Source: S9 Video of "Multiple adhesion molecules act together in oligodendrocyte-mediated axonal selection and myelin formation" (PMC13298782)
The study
Oligodendrocytes extend processes that contact axons and can wrap them in myelin sheaths. The authors delete three myelin-associated adhesion molecules, Cadm4, Cntn1b and Mag, in different combinations in zebrafish and study oligodendrocytes and myelin in the larval spinal cord.

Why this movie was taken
It belongs to a set following single, newly differentiating oligodendrocytes in wild-type and mutant larvae. This one is from a triple knockout lacking all three molecules (label CCM-/-). The larva is alive, anaesthetised and mounted on its side in agarose. A membrane-targeted EGFP (myrf:EGFP-CAAX, shown in white) sparsely labels oligodendrocyte lineage cells, outlining cell body, processes and any sheaths; the paper notes rare off-target labelling of axons in this movie. Single panel; confocal, time-lapse images displayed as maximum projections in the paper. One image every 15 min for 13 h, between 2.5 and 3.5 days post fertilization; the printed clock runs from 00:00 to 13:00 hrs. Scale bar 10 µm.

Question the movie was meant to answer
How do the labelled cell and its processes behave over 13 h when all three adhesion molecules are missing?

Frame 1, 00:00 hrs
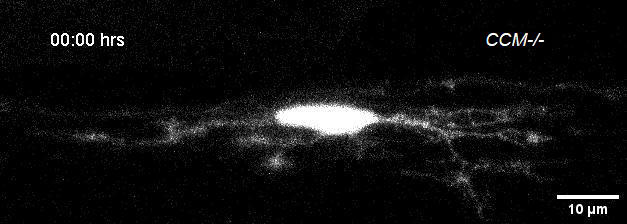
A newly differentiating oligodendrocyte is exploring the axons of the larval spinal cord, where it must choose which contacts to turn into myelin. From other work, such cells extend and retract many fine, actin-driven processes. Those that find a suitable axon are stabilised, spread along it and wrap it, and sheaths are mostly started within a window of a few hours. Adhesion molecules are thought to help hold glial membrane to axon. Cadm4 and Mag are placed to do this at the innermost myelin membrane, whereas contactin-1 is best known on the axon side of the paranodal junction (PMC6805957), so the axons as well as the glial cell may be altered here. This larva lacks all three, so the movie asks whether the cell can still extend processes, keep its contacts and convert them into sheaths.

At the start, the cell can clearly build an arbor without them. EGFP-CAAX outlines a spindle-shaped soma about 17 µm long, with thin, branched processes reaching tens of micrometres from both ends. Most run along the cord's long axis, as expected if they follow unlabelled axons, while one branch cuts across. Small swellings along them may be branch points or growing tips. I see no convincing mature sheaths; the closely paired strands could be early wrapping or just neighbouring processes. The faint, long upper strand could be an off-target labelled axon.

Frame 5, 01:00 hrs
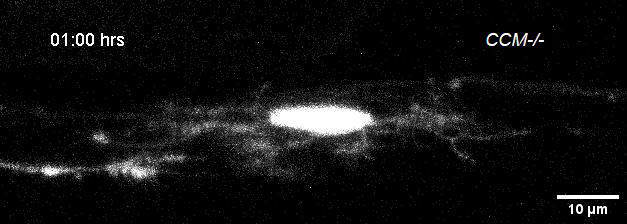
The oligodendrocyte is still sampling its surroundings, and contacts are lost as readily as they form. Ahead of the soma, the branch that cuts across the cord sends an arm lengthwise with a swollen tip, keeps it until 00:45, then shrinks to a short stub by 01:00. Its neighbour thins and loses its terminal swelling. Beneath the soma, a process with a broadened end forms by 00:45 but is diffuse an hour in. This turnover suggests actin-driven extension is intact. Exploring wild-type cells also withdraw processes, so one hour cannot show an adhesion defect.

A much brighter process enters between 00:45 and 01:00, reaching about 30 µm into view behind the soma. Its thin shaft and ragged, swollen front resemble a growth cone, so it is probably an off-target labelled axon, though a neighbouring glial process is possible. The faint upper strand holds its course, as an axon would. No clear sheath has formed.

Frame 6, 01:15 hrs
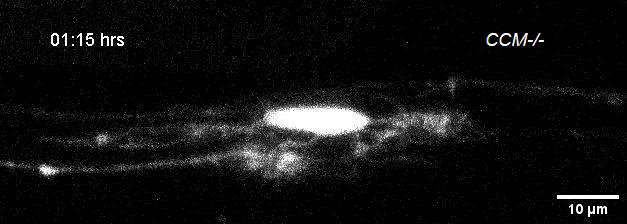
The off-target labelled axon is probably growing past the oligodendrocyte. Its swollen front moves forward by roughly 20 µm in 15 minutes and now lies beneath the soma, trailing a thin, continuous shaft, while a bright varicosity further back stays put. That pattern, with the tip advancing beyond a stationary shaft, fits growth-cone extension and strengthens the axon reading over a neighbouring glial process. The two rounded lobes at the front could both belong to the growth cone, but diffuse membrane already lay beneath the soma, so one may be the oligodendrocyte's own. Overlap in projection does not show that axon and cell touch.

The oligodendrocyte itself keeps remodelling. Ahead of the soma, its long forked process is no longer distinct, and membrane signal is instead concentrated in a dense tuft within about 15 µm of the cell body. It has probably withdrawn distal contacts while ruffling or sprouting closer in. No process has taken on a sheath-like form.

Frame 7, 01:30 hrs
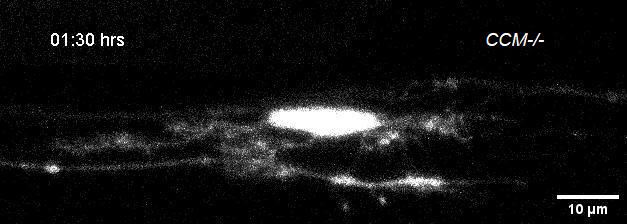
The off-target labelled axon has grown past the oligodendrocyte. Its swollen front has moved about 20 µm further, now beyond the soma, with a faint filament reaching roughly another 13 µm ahead. The front has also changed from rounded lobes to two elongated swellings joined by a thin neck, while the rear varicosity stays in place. This fits a growth cone streamlining as it runs along a longitudinal tract, with the filament probably a leading filopodium. At roughly 80–95 µm per hour it is fast: pioneer axons of the zebrafish nucMLF averaged about 14 µm per hour (PMC2278142). It is therefore more likely a later axon following an established tract than a pioneer. The small spots beside it may be side filopodia.

A diffuse membrane patch remains behind and below the soma after the front has passed, so at least part of the earlier lobed signal was probably the oligodendrocyte's own. Ahead of the soma, its dense tuft has resolved into a few compact clumps, consistent with continued local remodelling. The elongated swellings belong to the advancing axon and should not be taken for new sheaths.

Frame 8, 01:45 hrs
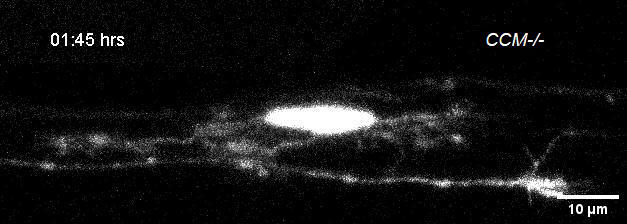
The off-target labelled axon keeps growing at roughly the same pace. Its front advances another 20 µm or so along the line of the earlier leading filament, supporting the idea that this was a leading filopodium. The front is now a broad, splayed growth cone with several filopodia: one runs obliquely for about 9 µm and then turns lengthwise, probably along a parallel fibre, and shorter ones point backward and to the opposite side. The axon may be widening its search of the local substrate while still advancing. Behind the cone, the former swellings have thinned into a continuous shaft with small varicosities.

The oligodendrocyte continues to remodel. Ahead of the soma, its clumps are now linked by fine strands ending in small swellings about 13 µm out, suggesting renewed short-range extension. Its diffuse patch behind and beneath has broken into smaller clumps and a thin process. Nothing yet resembles a sheath.

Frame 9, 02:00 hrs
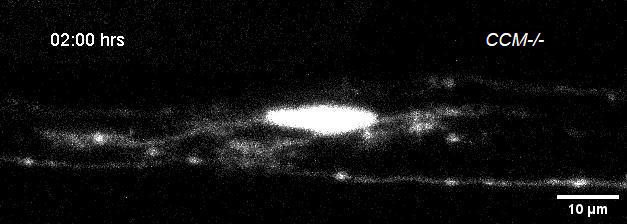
The off-target labelled axon has carried its growth cone out of view, so it advanced at least another 10 µm and left a thin shaft behind. The splayed front and side filopodia, including the long one that turned lengthwise, are gone from this stretch. They were therefore transient probes that made no lasting branch, and the membrane was probably withdrawn or carried forward as the cone moved on. Small varicosities now dot the shaft. Some lie a few micrometres from earlier ones, which suggests mobile cargo or membrane swellings rather than fixed structures.

The oligodendrocyte is extending again. Ahead of the soma, a fine lengthwise process now reaches about 18 µm, with fainter signal beyond, past a brighter clump nearer the cell. Behind, its membrane forms a more continuous strand running back from the soma, while the diffuse patch beneath persists. Processes can thus regrow along the tract without the three adhesion molecules, but none has become a recognisable sheath.

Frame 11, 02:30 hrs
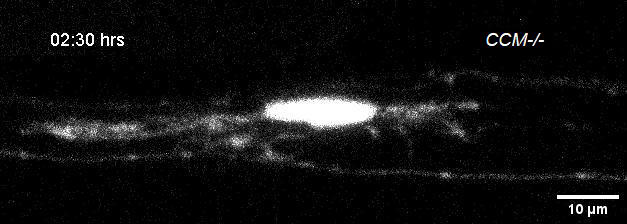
The oligodendrocyte is building up membrane on one process behind the soma while trimming and re-branching those ahead. The rear process, still joined to the soma by a continuous strand, brightens from a faint track with one bright spot into a thicker, uneven stretch about 15 µm long, most of the gain coming by 02:15 and persisting at 02:30. This probably reflects membrane delivery and spreading along an unlabelled axon, so it is a candidate early wrap. Bundled or overlapping processes would look similar. Its unevenness does not settle the matter, because a wild-type oligodendrocyte filmed the same way also makes short, lumpy segments before they smooth into sheaths.

Ahead, the lengthwise process holds a bright end segment of about 8 µm at 02:15, but its end has drawn back about 3 µm by 02:30. An oblique branch and a faint side twig have become clearer below it, so exploration continues there. The diffuse patch beneath has condensed into small clumps, one overlapping the axon's path, though contact is unproven. The off-target axon's shaft stays in place while its varicosities change, supporting mobile swellings or cargo.

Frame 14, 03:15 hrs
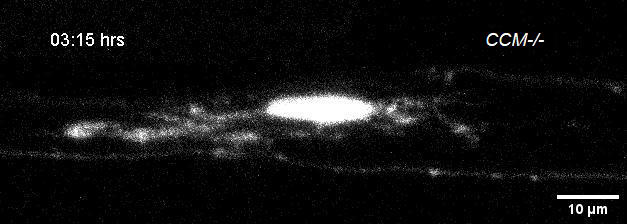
The oligodendrocyte is not consolidating its candidate wrap. The thickened stretch on its rear process dims along its inner part by 02:45, leaving most membrane near the far end, and by 03:15 it is two swollen clumps, each about 5 µm long, joined by weaker signal. The faint tip beyond has also drawn back several micrometres. Lumpiness alone would not count against a wrap, since early wild-type segments are lumpy too, but losing the middle and the tip together suggests that membrane is pooling and partly retracting. This weakens the early-wrap reading, although uneven wrapping remains possible.

Ahead of the soma, the lengthwise process fades at its end while membrane gathers in clumps close to the cell. The oblique branch, by contrast, persists for the full 45 minutes with a swollen tip, so some processes can be maintained without the three molecules. Two twigs point toward the off-target axon at 02:45. The one behind the soma is new and is gone by 03:00, consistent with brief probing; the one ahead had held its place since 02:15 before it too was lost. Contact is unproven for both.

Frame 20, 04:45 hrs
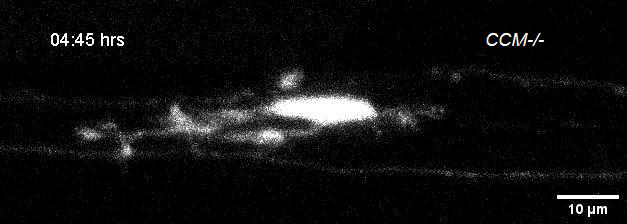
The oligodendrocyte keeps redistributing membrane among contacts without settling any into a recognisable sheath. The two swollen clumps on its rear process shrink and fade by 03:45 as a denser meshwork builds nearer the soma, probably by withdrawal of distal membrane plus new local branching. This argues further against an early wrap there. Membrane later reappears at the far end, so that path is revisited rather than abandoned. By 04:45 the meshwork has resolved into distinct strands, with a short spur and a swollen side twig overlapping the off-target axon's path. The side twig lies where others appeared at 02:45 and 03:45, so the cell is repeatedly probing one spot about 23 µm behind its soma.

Ahead, the oblique branch disappears by about 03:45, so its earlier persistence was temporary. A twig extends toward the axon at 04:15, at the place where one stood until 02:45, swells at its tip by 04:30 and is gone 15 minutes later. Such returns could mean a favoured site on the axon or a fixed branch point on the cell.

The lower rear strand, roughly 12 µm long, outlasts these probes and ends the interval with a bright swelling; it is now the better wrap candidate, though still uneven. A rounded body appears above the soma by 04:45, possibly a new process tip or another passing growth cone.

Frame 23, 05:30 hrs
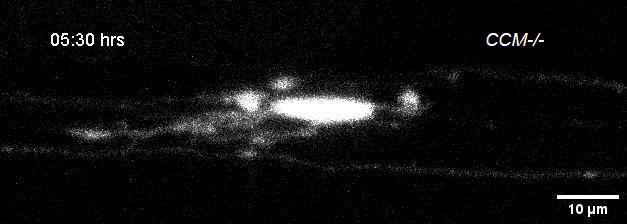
The oligodendrocyte loses its best wrap candidate and gathers membrane in compact swellings close to the soma. The bright swelling on the lower rear strand enlarges by 05:00, but from 05:15 it dims and breaks into small clumps, so it was probably a transient pool of membrane and not a sheath being stabilised. The side twig overlapping the off-target axon's path has largely withdrawn by 05:00. A new small clump near that path at 05:30 suggests renewed probing, though contact is unproven.

Two compact bodies appear at the rear of the soma by 05:15. One is lost within 15 minutes, while the other grows to about 4–5 µm. Ahead, the branched tuft condenses into a similar swelling. These could be retraction bulbs or ruffling tips about to extend again.

The body above the soma nearly vanishes, then returns in almost the same place, which favours a local process tip over a passing growth cone. The distal rear clump persists, so some distant membrane is kept, but without sheath-like spreading.

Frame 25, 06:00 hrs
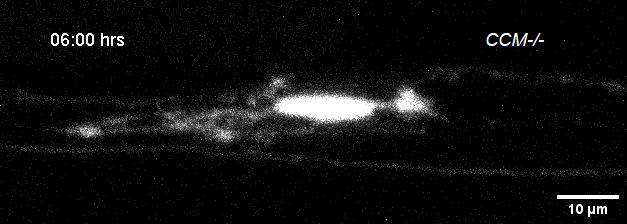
The oligodendrocyte is still cycling membrane through short-lived swellings, but it now holds and reshapes one process ahead of the soma. The compact body at the soma's rear, which had grown until 05:30, collapses to a faint remnant within 15 minutes. Over the same interval the body above the soma expands into two lobes about 6 µm across, then shrinks by 06:00 to a small knob joined to the soma's rear by a faint oblique strand. That link supports the reading of a local process tip. The opposite changes could reflect membrane shifting between neighbouring processes, but independent ruffling would look the same.

Ahead, the swelling persists on a clearer neck and becomes triangular, with a fine point angled outward. It is probably re-extending, so this one looks less like a simple retraction bulb.

The probe near the off-target axon has faded by 06:00, while a new clump forms about 8 µm behind the soma. The distal rear clump stays, at about 5 µm long. Half an hour without lengthening does not rule out a nascent sheath: in other zebrafish work these start at 2–5 µm and mean growth was about 0.6 µm per hour or less on the axon types measured (PMC7523326). Its size and persistence now make it the strongest wrap candidate, although no lumen is resolved.

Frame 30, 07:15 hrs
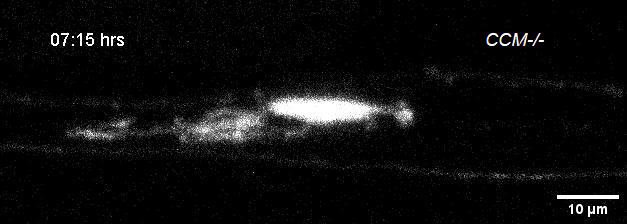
The oligodendrocyte is shifting toward its rear arbor, while the process ahead of the soma wastes away. The front swelling rounds up and loses its fine point by 06:15, then shrinks steadily to a bulb about 3 µm across on a short neck. My earlier reading of re-extension therefore looks wrong, and gradual retraction is more likely. A fine twig beneath the front of the soma appears by 06:30 and is lost by 06:45, so probing continues there on a small scale.

Behind the soma, loose strands fill in gradually to form a dense, ragged patch about 13 µm long and 5 µm wide by 07:15. This probably reflects local branching and ruffling, perhaps fed by membrane withdrawn elsewhere. Its breadth argues against a single sheath.

The distal rear clump, which had not lengthened before, stretches from about 6 to 10 µm, partly through a side branch. It keeps its place and may be spreading along an axon, but it remains uneven and forked, so wrapping is unproven.

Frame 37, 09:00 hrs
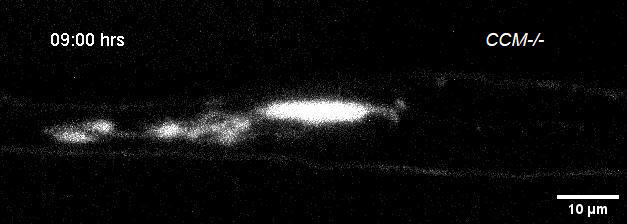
The oligodendrocyte is moving membrane outward along its rear arbor, still without forming a smooth sheath. A compact bright body forms beside the soma's rear by 07:30 and remains, with some reshaping, until about 08:30. By 09:00 it has faded, while a clump about 4–5 µm long stands out at the outer edge of the ragged patch, which has loosened and spread lengthwise. Outward membrane flow would explain this order, though independent local ruffling could too.

The distal clump brightens, mainly from 08:30, into two lobes. Measured from the soma, to discount slight drift, its tip moves out about 2–3 µm, while the faint inner end fluctuates and shows no steady outward shift. At about 9–10 µm long, it is nearly twice its length at 06:00. Holding one site and passing 5 µm is what stabilised nascent sheaths do in other zebrafish work (PMC7523326), so early wrapping remains possible. Two overlapping process ends would look similar. A wild-type oligodendrocyte filmed the same way has by this clock time drawn several smooth sheaths from such lumps, so this one is at best a single, poorly consolidated wrap.

Ahead of the soma, the bulb shrinks by 07:30 but resprouts as a small fork by 07:45. The fork persists, so my description of this process wasting away was premature: it can still branch, but gains no length.

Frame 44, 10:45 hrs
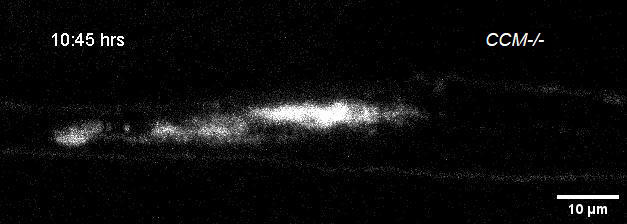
The oligodendrocyte has changed state: after hours of remodelling around a soma that stayed in place, its cell body is now reorganising. Until 10:00 the soma remains a smooth, bright spindle about 17 µm long, with the small fork ahead of it, although its profile has narrowed by about a quarter since 03:00, from gradual shrinkage, loss of EGFP signal or both. By 10:15 the fork merges into a blunter front. A dim gap crosses the soma by 10:30, and by 10:45 its outline is ragged and its signal uneven, with diffuse membrane reaching a few micrometres beyond the old fork.

Early degeneration is a plausible guess, with the plasma membrane blebbing or losing its organisation. Forward displacement of the soma or broad ruffling would also fit. A simple loss of focus is less likely, because the off-target axons stay similarly visible.

The rear arbor dims and blurs. Its distal clump, which had held at about 8–10 µm until 10:15, shortens to roughly 7 µm with one main lobe, and the link to the inner patch breaks into faint spots. The wrap candidate is therefore being lost just as the soma changes.

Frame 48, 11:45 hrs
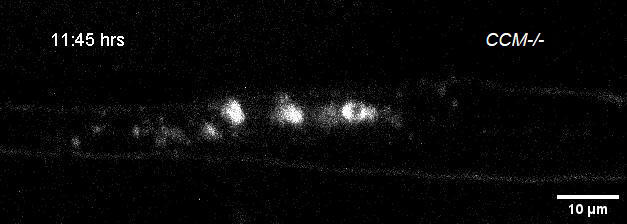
The oligodendrocyte is dying: its cell body breaks apart, which makes the earlier alternatives of soma displacement or ruffling unlikely. The distal rear clump dims by 11:15 and leaves only faint specks by 11:30. Meanwhile the soma, already ragged, draws out rearward by several micrometres from 11:00, then becomes lumpy by 11:15 and knotted by 11:30. By 11:45 it has split into three bodies, each about 3–6 µm across, with clear gaps between the first two. The rearmost lies behind the soma's former end, and the front one is double-lobed, descending from two pieces already distinct at 11:30. The inner rear patch collapses into small puncta in the same final step.

This resembles apoptotic fragmentation, in which caspases and actomyosin contraction (known from other work) divide a cell into membrane-bound bodies. No death marker confirms the pathway. The off-target axons stay continuous, arguing against general tissue damage or lost focus.

From other work, in mammals many newly differentiated oligodendrocytes are lost before they myelinate, probably by apoptosis (PMC8335399). Poor axonal support after failed wrapping could be the cause here, but that is a guess. A wild-type cell filmed on the same schedule survives, which weakens a general phototoxicity explanation, though heightened sensitivity or chance death cannot be excluded from one cell.

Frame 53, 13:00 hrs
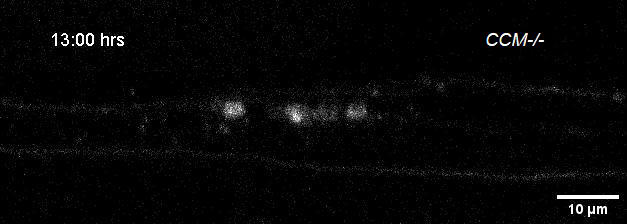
The dead oligodendrocyte's remains are being degraded or cleared. The three soma fragments stay almost in place while their EGFP-CAAX signal falls, fastest between 12:00 and 12:15 and then more slowly, to about 40% of the 11:45 level by 13:00. The two lobes of the front body are clearly separated at 12:00; the leading lobe then fades, leaving one dim body by 13:00. Puncta from the rear arbor disappear piecemeal, with only faint specks left.

Phagocytes may be engulfing and acidifying the fragments, which would quench EGFP, but they are unlabelled here, and membrane rupture or breakdown could look similar. Bleaching alone is unlikely, since the off-target axons remain continuous and show no clear dimming.

Over 13 h, this triple-mutant cell extended and revisited processes, formed no recognisable mature sheath and then died. That fits failed stabilisation of axon contacts, but a single cell cannot show that losing the adhesion molecules caused its death.

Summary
Oligodendrocytes sample axons with dynamic processes. From other work, contacts that hold are stabilised, spread and wrapped into sheaths. This triple-mutant cell began with branched processes reaching about 28 µm ahead of the soma and 40 µm behind (00:00). The front arbor shortened within two hours. Between 01:00 and 02:00 an off-target labelled axon probably grew past, its growth cone advancing 20–24 µm per 15 min.

The cell kept extending, branching and withdrawing processes, and probed some spots repeatedly. Membrane pooled in swellings on the rear arbor, but candidate wraps seen at 02:30 and 04:45 broke up. A distal rear clump held its place from about 04:15 to 11:00 and lengthened from about 5 to 9–10 µm, a possible nascent sheath that never became smooth. By 07:15 the front arbor was a short bulb, which later resprouted as a small fork. The soma's profile narrowed by about a quarter between 03:00 and 10:00. From 10:15 it lost its smooth outline, and by 11:45 it had fragmented, resembling apoptosis. The remains dimmed until 13:00, while the off-target axons stayed continuous.

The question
The movie answers this clearly for this cell, but only partly for the role of the molecules. Without Cadm4, Cntn1b and Mag, the cell still extended, branched and revisited processes (00:00, 01:45, 04:45). One distal clump lasted for hours, but nothing became a recognisable mature sheath. The cell then died: the soma deteriorated from 10:15, had fragmented by 11:45 and remained as fading bodies at 13:00. A wild-type cell filmed on the same schedule also had short, lumpy segments at 05:00–06:00, but drew them into several smooth sheaths by about 08:00 and survived. The visible difference is therefore in consolidation, not in early exploration, which fits failed stabilisation of axon contacts. However, most target axons are unlabelled, so adhesion was not seen directly. The wild-type example was chosen as a survivor, and another triple-mutant cell of the set survived its 13 h, so single cells cannot establish cause.

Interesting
1. Arbor withdrawal may not itself be the defect. Front reach fell from about 28 to 6 µm by 07:15, while rear reach fell only to about 33 µm. The wild-type cell also drew in one side, from about 28 to 14 µm by 05:00, but regained 30 µm by 13:00 as its sheaths lengthened. The mutant's front never regrew. I am confident of the shapes, not the cause. Labelling axon subtypes and tracking many cells would test this.

2. The distal rear clump began to shorten at about 10:30, as the soma became irregular, and had faded by 11:30, before the soma split at 11:45. Loss of axonal support could trigger death, or death could begin centrally and starve the processes. In a cadm4/mag double mutant, a dying cell's extended sheaths broke up over an hour before its soma, so death can also follow sheath extension. Causality is open. A live caspase reporter, caspase inhibition and lower light doses would help.

3. Fine twigs returned to the same places along the off-target axon's path: behind the soma at 02:45, 03:45 and 04:45, and ahead of it at 02:15–02:45 and 04:15–04:30. Each visit was lost within about 15–45 minutes. They may be contacts that failed to hold, or merely overlap in projection. Two-colour, high-resolution z-stacks could measure contact duration in mutants and wild type.

